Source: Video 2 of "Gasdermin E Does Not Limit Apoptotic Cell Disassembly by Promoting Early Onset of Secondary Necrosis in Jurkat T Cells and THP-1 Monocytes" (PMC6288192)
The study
The authors ask what gasdermin E (GSDME), a protein cut by caspase 3, does in dying human cells. Earlier work proposed that it drives lysis of the plasma membrane (secondary necrosis) and thereby limits the break-up of apoptotic cells into apoptotic bodies. They disrupt the gene with CRISPR/Cas9 and induce apoptosis.

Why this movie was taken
Videos 1 and 2 are a pair showing Cas9 control and GSDME-/- human Jurkat T cells after UV irradiation (150 mJ/cm2). From the order in the text this one is probably GSDME-/-, but the file does not say so. Cells sit on poly-L-lysine-coated chambered coverglass at 37°C with 5% CO2. Single panel, time-lapse differential interference contrast (DIC), 63x oil objective; greyscale, with no fluorescent marker shown. 70 frames; the paper describes imaging over 4 h after UV, but no clock is visible in the frames supplied and the frame interval is not stated. Scale bar 10 µm.

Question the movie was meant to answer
How does the morphology of these cells change over time after UV, and does it differ between cells with and without GSDME?

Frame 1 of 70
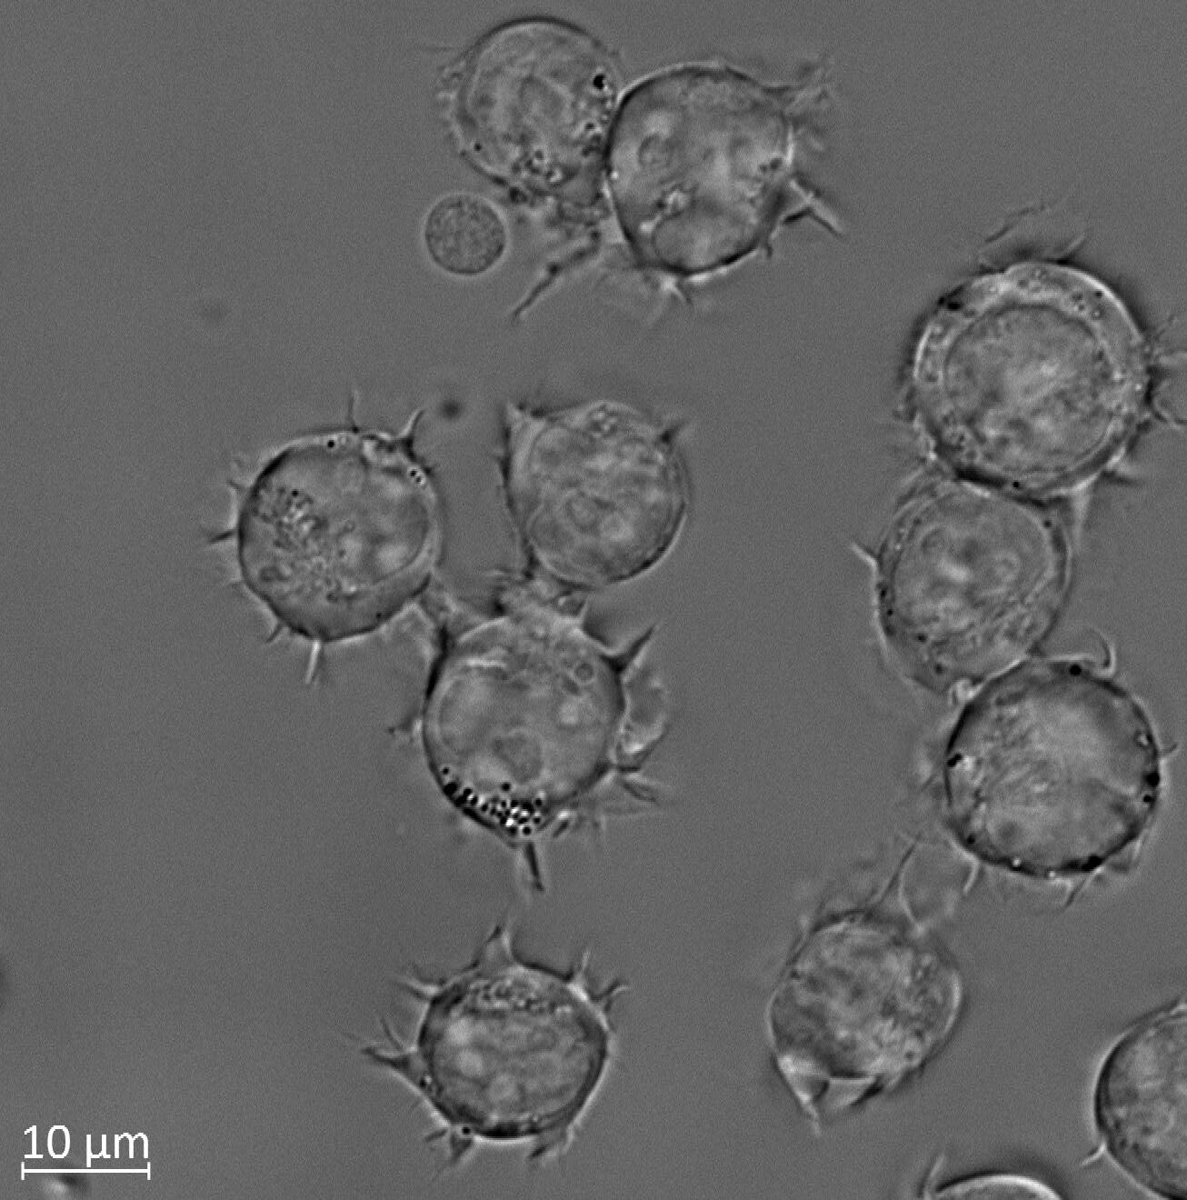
These Jurkat cells, a human leukaemic T-cell line, are still intact and have not visibly begun to die. Each is dominated by a large nucleus within a thin rim of cytoplasm; in two of the stacked cells the nuclear outline is smooth and complete. Spikes and thin membrane sheets, probably actin-supported, project from most cells onto the polylysine or toward neighbours, so the cortex still holds its shape and adhesion. The small dark granules clustered in some cells are probably lipid droplets or vesicles, which DIC cannot identify. No cell is blebbing, shrunken or ballooned. One granular sphere about 6 µm wide, beside the upper pair, may be a fragment of an earlier death.

UV damages DNA, and in such cells this typically leads to mitochondrial permeabilisation and caspase 3 activation. Caspase 3 cleaves ROCK1, driving actomyosin blebbing, and also GSDME, whose N-terminal fragment can form plasma-membrane pores. The experiment asks whether GSDME governs the switch from blebbing and fragmentation to swelling and lysis. If these cells lack it, as is probable but unstated, the earlier proposal predicts delayed lysis and more apoptotic bodies. DIC reports shape only, so caspase activity and membrane permeability must be inferred.

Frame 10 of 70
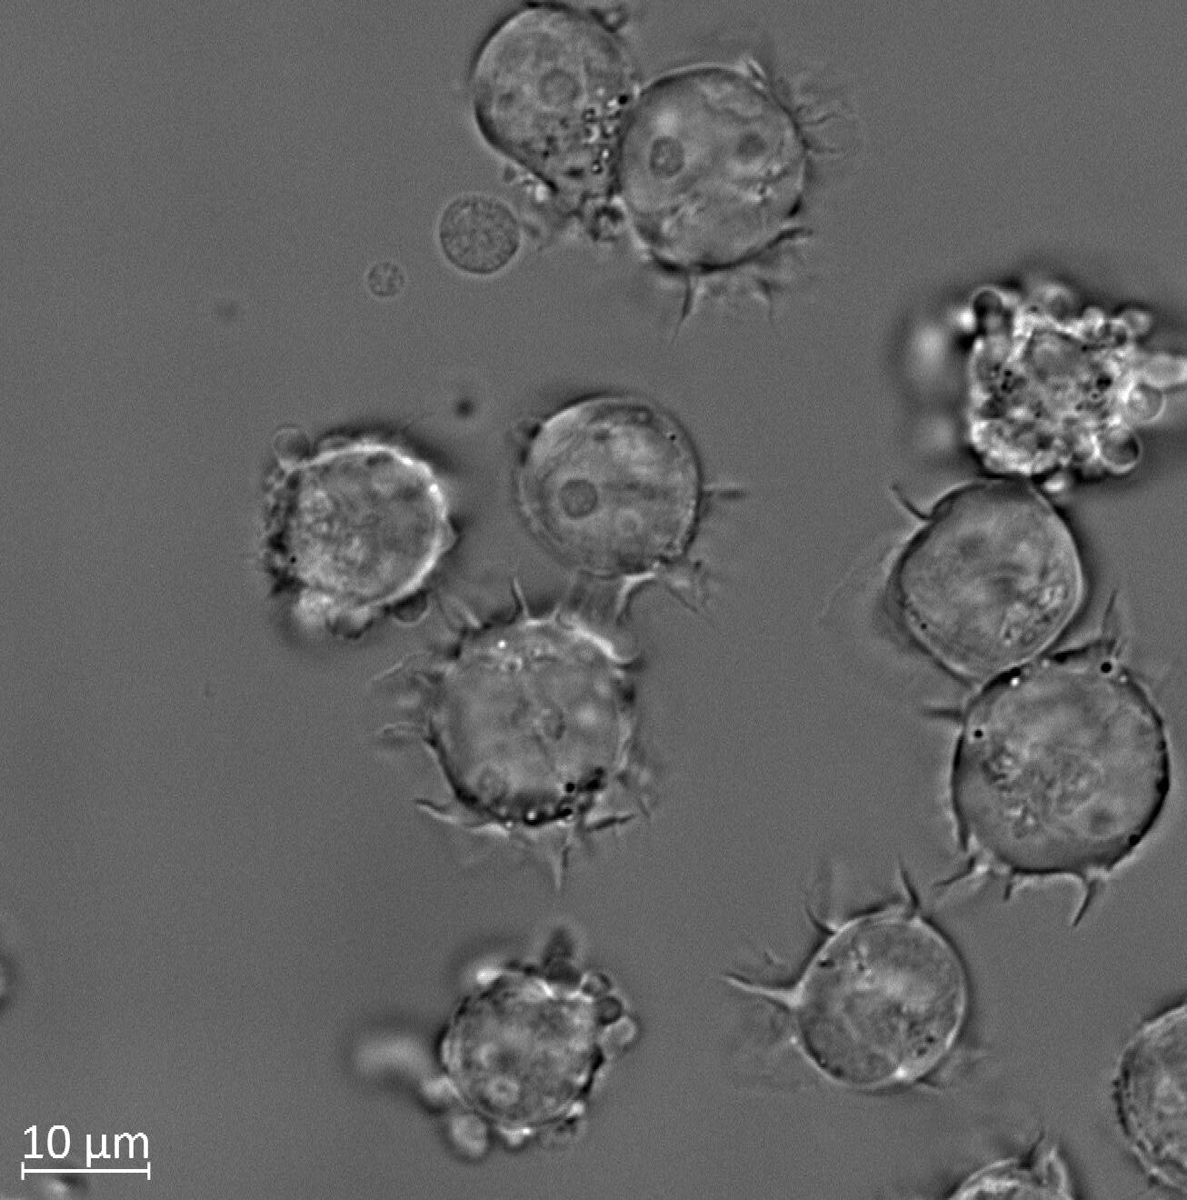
Three of the Jurkat cells have now entered the execution phase of apoptosis, one after another. The top cell of the stack sheds most of its spikes by frame 6 while still whole, blebs at frame 7, and is now a contracted body of about 12 µm, down from about 18 to 19 µm, studded with blebs. The lowest cell on the left likewise lost most of its spikes and rounded up at frames 8 and 9 before blebbing at frame 10. The left-hand cell still had spikes at frame 9 and began blebbing within one frame.

Such abrupt but staggered onset fits what is known of caspase activation: the delay varies between cells, but execution is fast once mitochondria permeabilise. Caspase-cleaved ROCK1 probably drives the actomyosin contraction that pushes cytoplasm out where membrane detaches from cortex; in other cells ROCK1 cleavage is needed for forceful contraction and blebbing (PMC8087448).

The remaining cells keep spikes and, in several, visible nucleoli. No blebbing cell has ballooned, so lysis is not evident yet, but this is too early to indicate GSDME status.

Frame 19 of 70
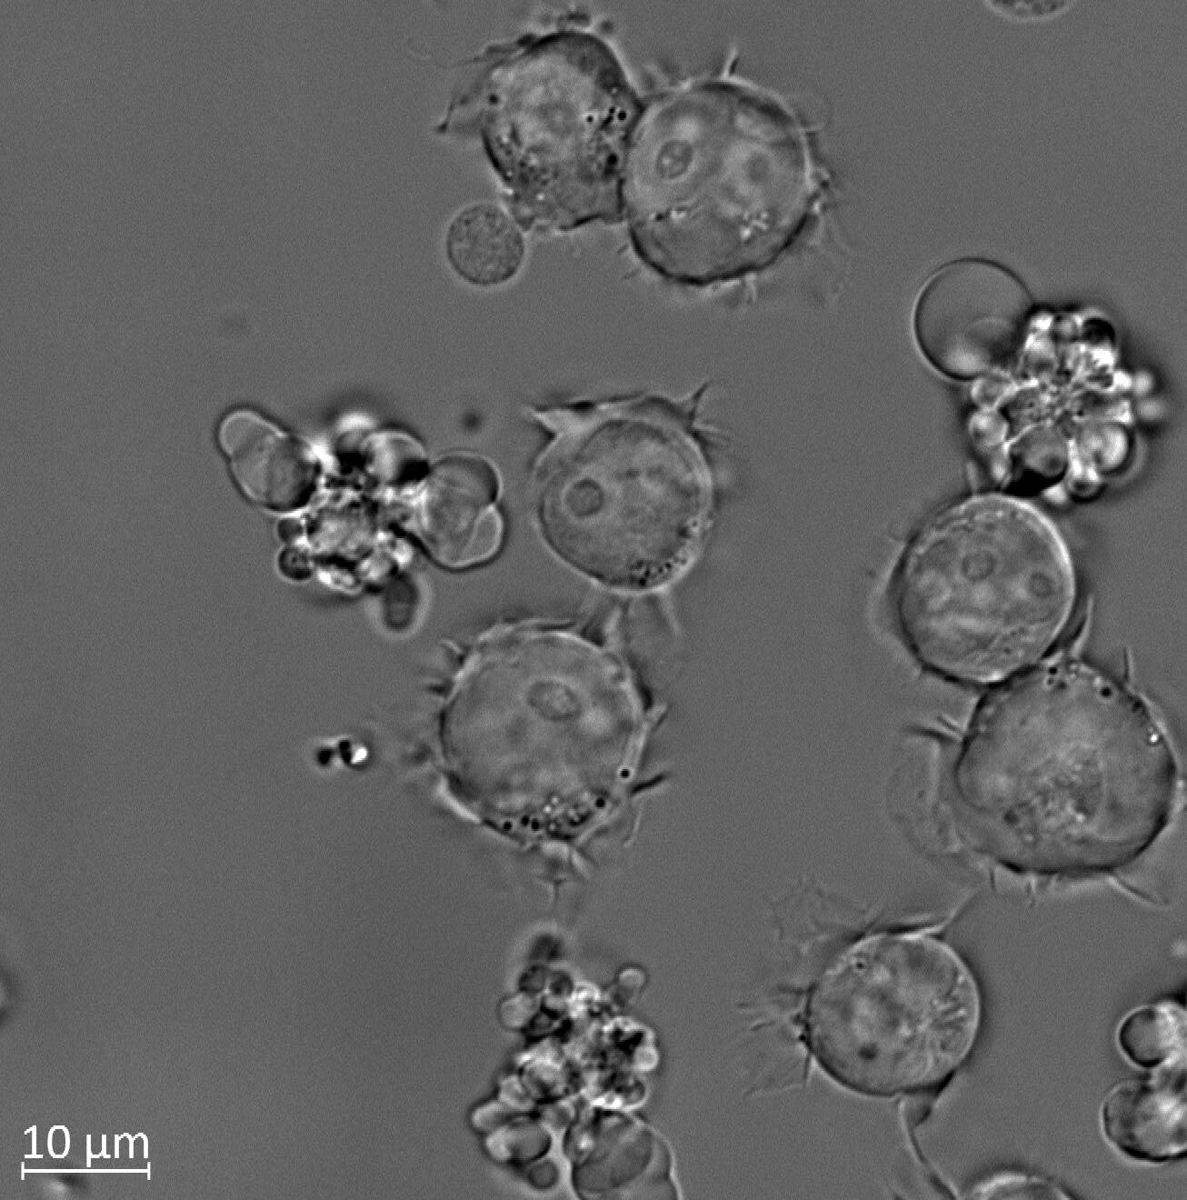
The dying Jurkat cells have moved from surface blebbing to breaking up into lobes. The left-hand cell carried small blebs at frame 11, but by frame 19 its body has shrunk to a small core with elongated lobes several micrometres long. The lowest cell pushed large lobes well away from its body at frames 11 and 15, drew them back by frame 17, and is now a compact cluster, so even large protrusions can be reversed. Continued actomyosin contraction probably drives this by squeezing cytoplasm, and perhaps nuclear fragments, into the protrusions. Most lobes still cling together, so separation into free apoptotic bodies is not clear yet. A fourth cell, intact at frame 10 at the field edge, was blebbing by frame 15 and is now lobed.

The top cell of the stack threw out one large bubble, already about 9 µm wide when it appeared at frame 12. It looked smaller at frames 13 to 15, partly out of focus, and is about 9.5 µm now, so it was inflated within one interval rather than swelling steadily. Its contents now look close to the medium, which suggests dilution by water entry or local leakage, although its sharper focus contributes. The other lobes remain dense, so the whole cell has not visibly lysed, and the bubble alone cannot reveal GSDME status. Neighbouring cells keep spikes and nucleoli.

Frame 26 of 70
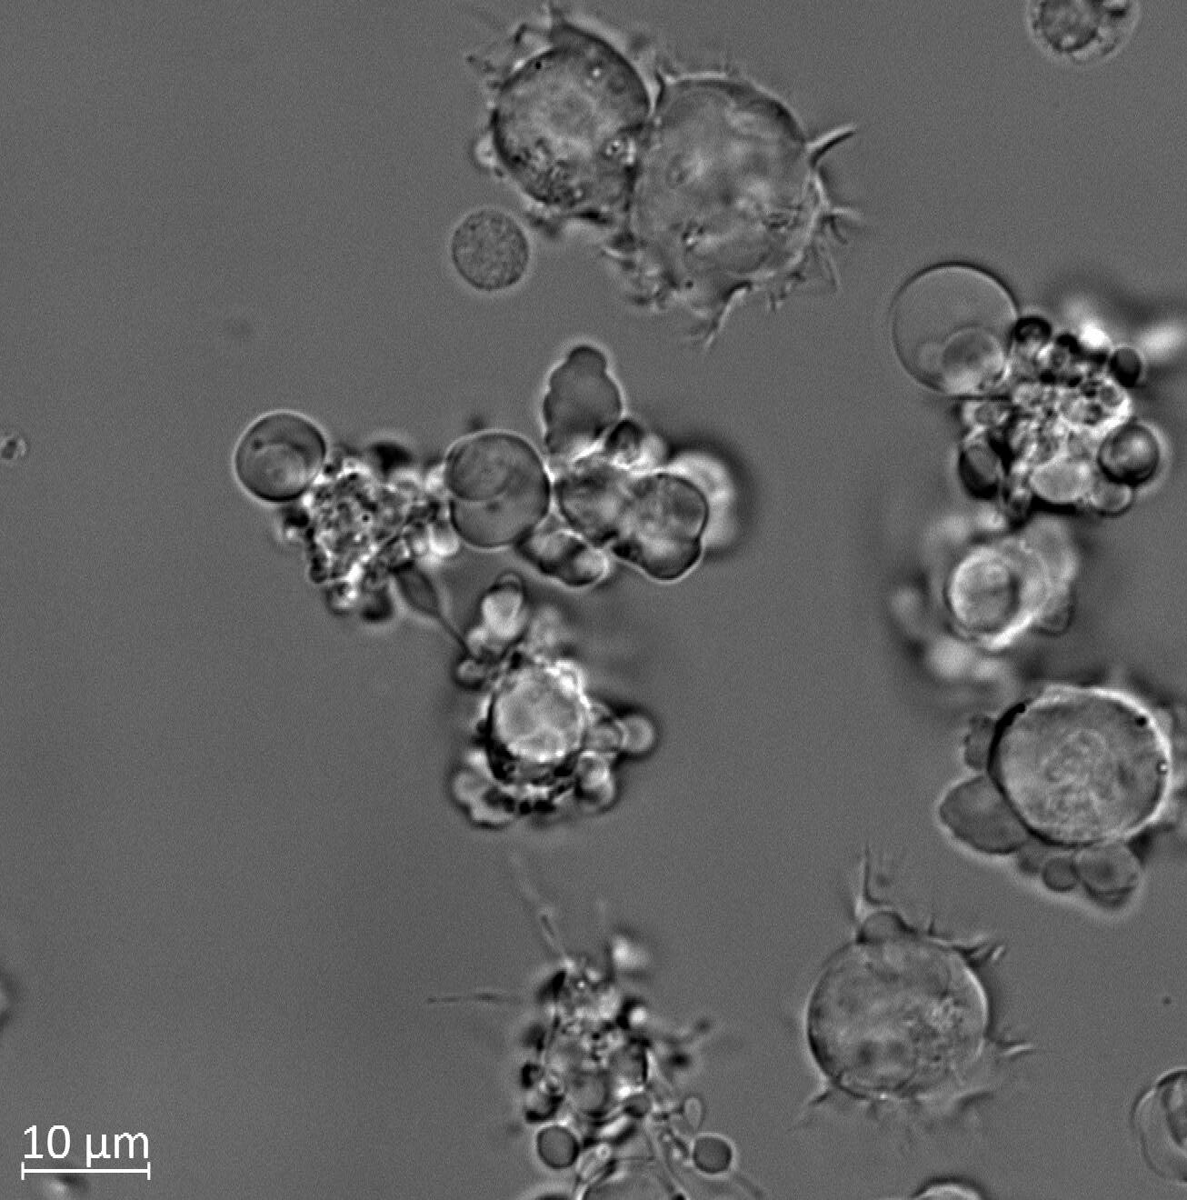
Four more Jurkat cells have entered execution, each collapsing within one to three frames. In the lower central cell, blebs replaced the spikes at frame 21 while a nucleolus was still visible, so cortical contraction preceded obvious nuclear breakdown; its 16 µm body then shrank to a core of about 8 µm. The upper central cell first lost its spikes and rounded up, then was lobed by frame 23. The middle stacked cell followed at frame 25 and its lower neighbour at 26, the latter pushing out broad lobes.

Earlier deaths are progressing to fragmentation: the lowest cell now bears thin strands with small bodies along them, and a fine tether extends from the left-hand cell. These may be apoptopodia, described in other apoptotic cells, or membrane drawn out between adhering fragments.

The pale bubble has barely grown, to about 10 µm, and has not burst. No whole cell has clearly ballooned, which is compatible with missing GSDME but also with lysis simply coming later.

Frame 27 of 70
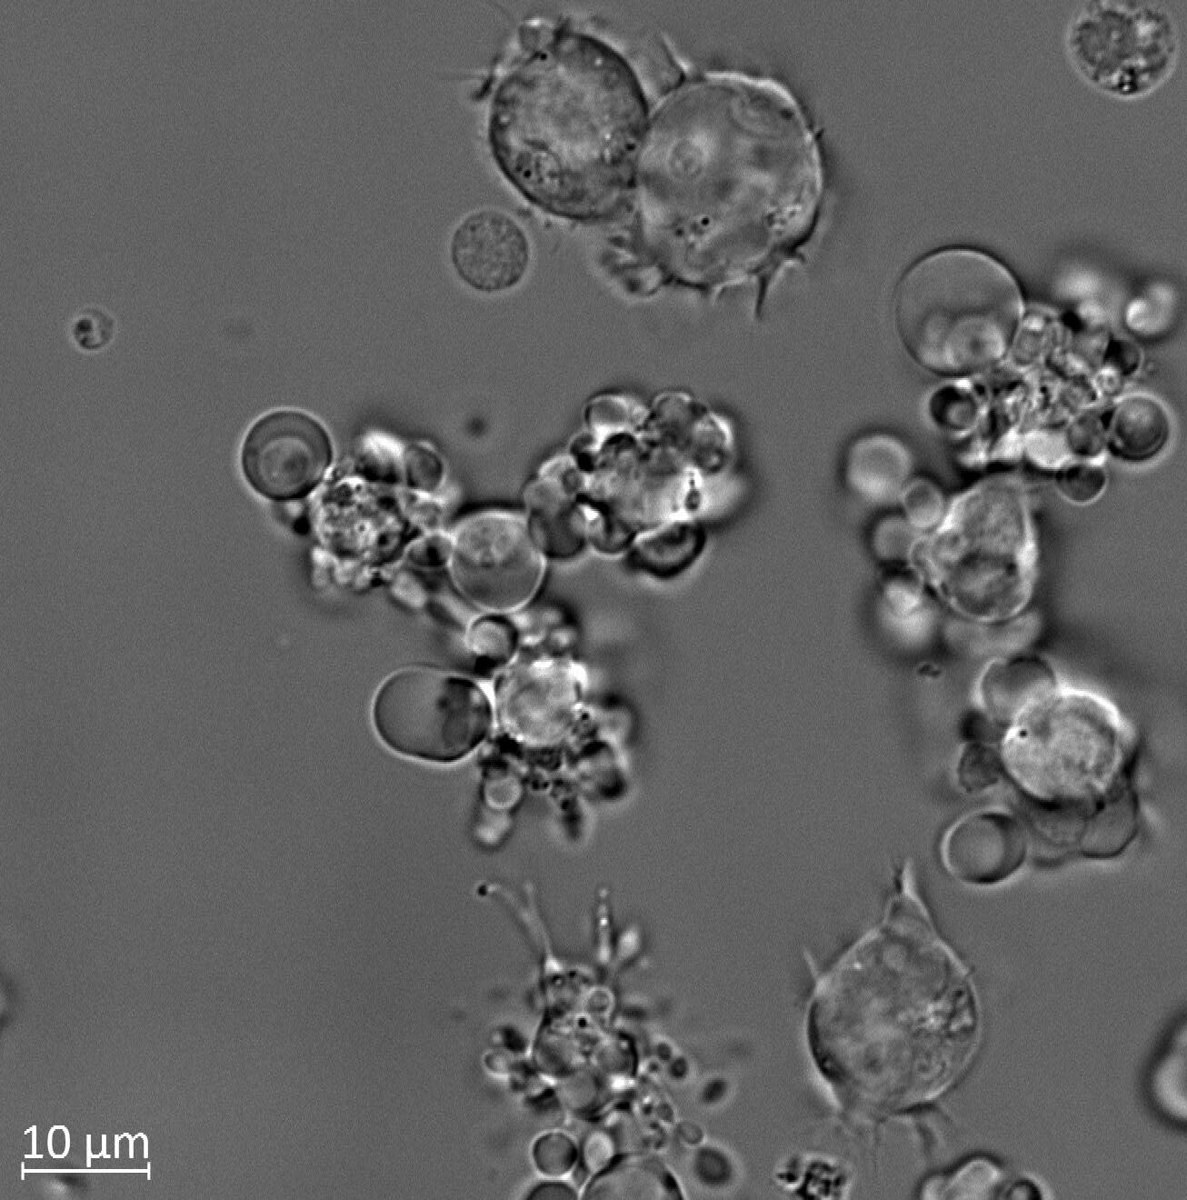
The Jurkat cells that had just started dying are now contracting quickly. The lower stacked cell's body drops from about 13.5 to 9.5 µm in one frame as its broad lobes round into separate-looking spheres, so cytoplasm is probably being squeezed out of the core into blebs. The upper central cell's few smooth lobes have become a tighter cluster of smaller ones, suggesting continued cortical contraction and bleb remodelling.

The lower central cell has put out a bubble about 9 µm long within this single interval. Part of it is almost as pale as the medium and part stays dense, so probably dilute fluid has entered one compartment without whole-cell lysis. The older pale bubble remains about 10 µm wide and intact.

The lowest cell extends longer, bulb-tipped strands, and several small bodies now look detached from its core, though out-of-plane tethers cannot be excluded. This favours apoptotic-body release, but GSDME status remains unresolved.

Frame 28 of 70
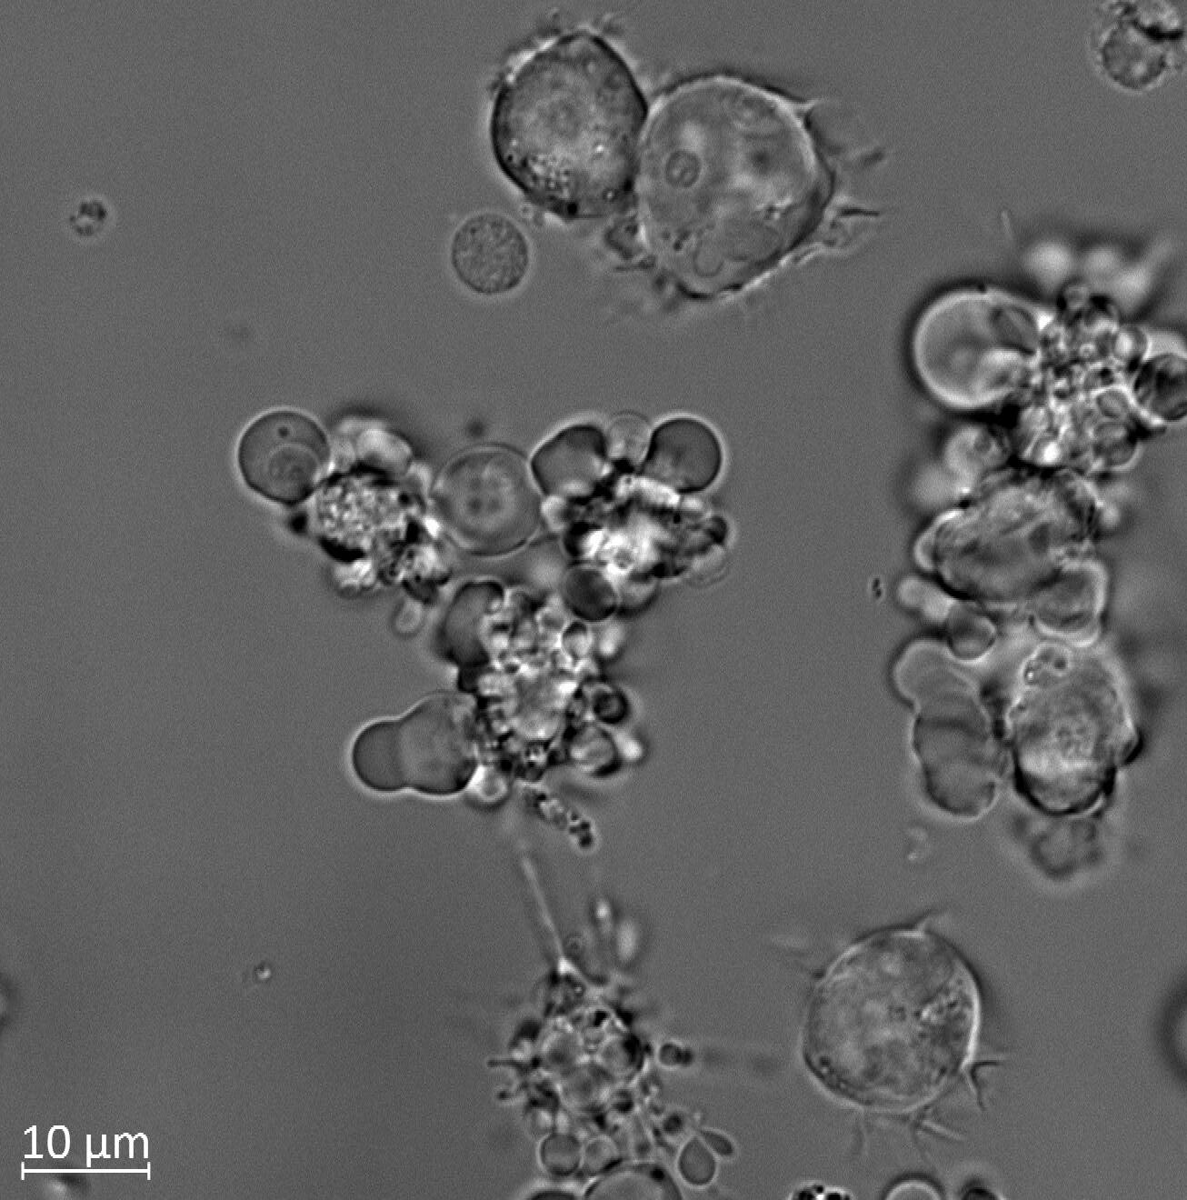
The newly dying Jurkat cells are blebbing reversibly, so the contraction seen at frame 27 was not one-way. The lower stacked cell's body is again about 13 µm long, and a creased lobe of similar length lies beside it where there were separate-looking spheres. The middle stacked cell has also broadened and exchanged its blebs for different lobes. Probably cytoplasm surges into blebs and partly returns as the actomyosin cortex reassembles and contracts, although a cell turning in the focal plane could add to the change.

The lower central cell has gone further: its smooth core is now a knobbly cluster of small lobes. Its large bubble is pinched into two compartments, and the almost medium-pale region is gone, which weakens my reading of dilution there. The lowest cell keeps its strands and now shows teardrop-shaped bodies beside it, consistent with drawn-out fragments.

The older pale bubble is intact at about 10 µm, and no whole cell has visibly lysed. The upper pair and lower right cell still have spikes.

